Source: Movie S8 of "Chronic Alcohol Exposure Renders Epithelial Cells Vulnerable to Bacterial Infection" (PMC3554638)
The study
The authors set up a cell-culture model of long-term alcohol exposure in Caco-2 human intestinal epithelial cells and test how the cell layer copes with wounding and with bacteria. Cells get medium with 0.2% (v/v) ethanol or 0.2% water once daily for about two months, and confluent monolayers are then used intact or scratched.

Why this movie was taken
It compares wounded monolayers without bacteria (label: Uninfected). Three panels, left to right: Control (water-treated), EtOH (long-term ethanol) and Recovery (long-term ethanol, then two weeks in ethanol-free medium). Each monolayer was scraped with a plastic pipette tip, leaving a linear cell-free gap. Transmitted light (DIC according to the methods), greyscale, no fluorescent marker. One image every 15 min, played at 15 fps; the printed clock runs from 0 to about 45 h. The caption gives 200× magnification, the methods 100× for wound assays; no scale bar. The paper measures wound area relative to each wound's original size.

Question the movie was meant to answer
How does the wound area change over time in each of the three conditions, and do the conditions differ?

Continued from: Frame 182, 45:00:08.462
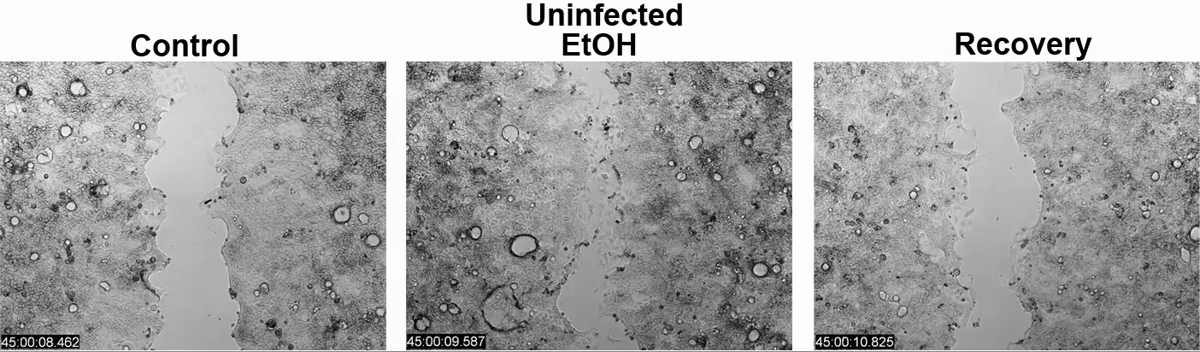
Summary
Wounded Caco-2 epithelium mainly closes its gap by collective restitution. Cells stay joined, and the front rows flatten and spread over bare substrate, probably by actin-driven protrusion, with an unknown contribution from division. At 00:00 all three sheets have abrupt, fairly straight margins studded with rounded cells. By 05:45 both margins of each wound have crept inward, and they continue without tearing or single-cell escape. Around 17:30-19:00 the Control edge swivels a rod lying ahead of it and draws it in, direct evidence that the margin pulls. After about 18:00 Control and Recovery slow to roughly half their early speed, while EtOH nearly holds its pace. Around 41:00 EtOH cells probably meet across part of the gap; by 45:00 its middle is sealed, leaving a notch and a pocket, whereas Control and Recovery keep open, lobed gaps. Behind the edges, refractile swellings fill, merge and collapse, some within 15 minutes, in all three conditions; most are probably fluid spaces between, within or beneath cells. No hole formed where they emptied.

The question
Partly. Wound area falls in all three conditions. Each loses about one-seventh by 05:45. At 45:00 the remaining area is about 36% of the original in Control, 28% in Recovery and roughly a tenth in EtOH. EtOH's narrow start favours it in relative terms. In distance covered, Recovery advances farthest (about 1.4 times Control) and EtOH about 1.2 times Control; Recovery starts widest yet ends slightly narrower than Control. The differences emerge mostly after 18:00. The movie argues against an ethanol closure defect and hints at faster closure, persisting after withdrawal, but one field per condition cannot establish either.

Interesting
1. Swellings repeatedly fill, merge and collapse in every condition, and were already present in Recovery at the start. They could be domes, which in other cultures form when transport moves fluid beneath the sheet (PMC10690596), or lumens or vacuoles. In the same study's unwounded, propidium iodide-stained sheets, large swellings appear in the EtOH field, smaller ones in Control, and their interiors look dye-free, which argues against clumps of dead cells. I am fairly confident of fluid, but unsure of the compartment or any ethanol effect. Confocal imaging with apical markers and dextran, plus transport inhibitors, would test this.

2. Initially straight margins become lobed, most clearly in Control and Recovery after 30:45, where thin arms close off small spaces that look bare. Elsewhere, convex edges crawl with lamellipodia while concave ones move by purse string (PMC12527913); the smooth arcs here could reflect the latter. The shape change is clear; its cause is speculative. Traction-force imaging, with actin and focal-adhesion reporters, would help.

3. Tissue near the margins looks paler and smoother late on, while cells farther back scarcely move; only one Recovery side drifts slightly toward its wound. Front rows probably thin to cover the gap. I am moderately sure, as focus and optics contribute. Cell-height imaging, tracked nuclei and EdU with a division block would separate spreading from proliferation.

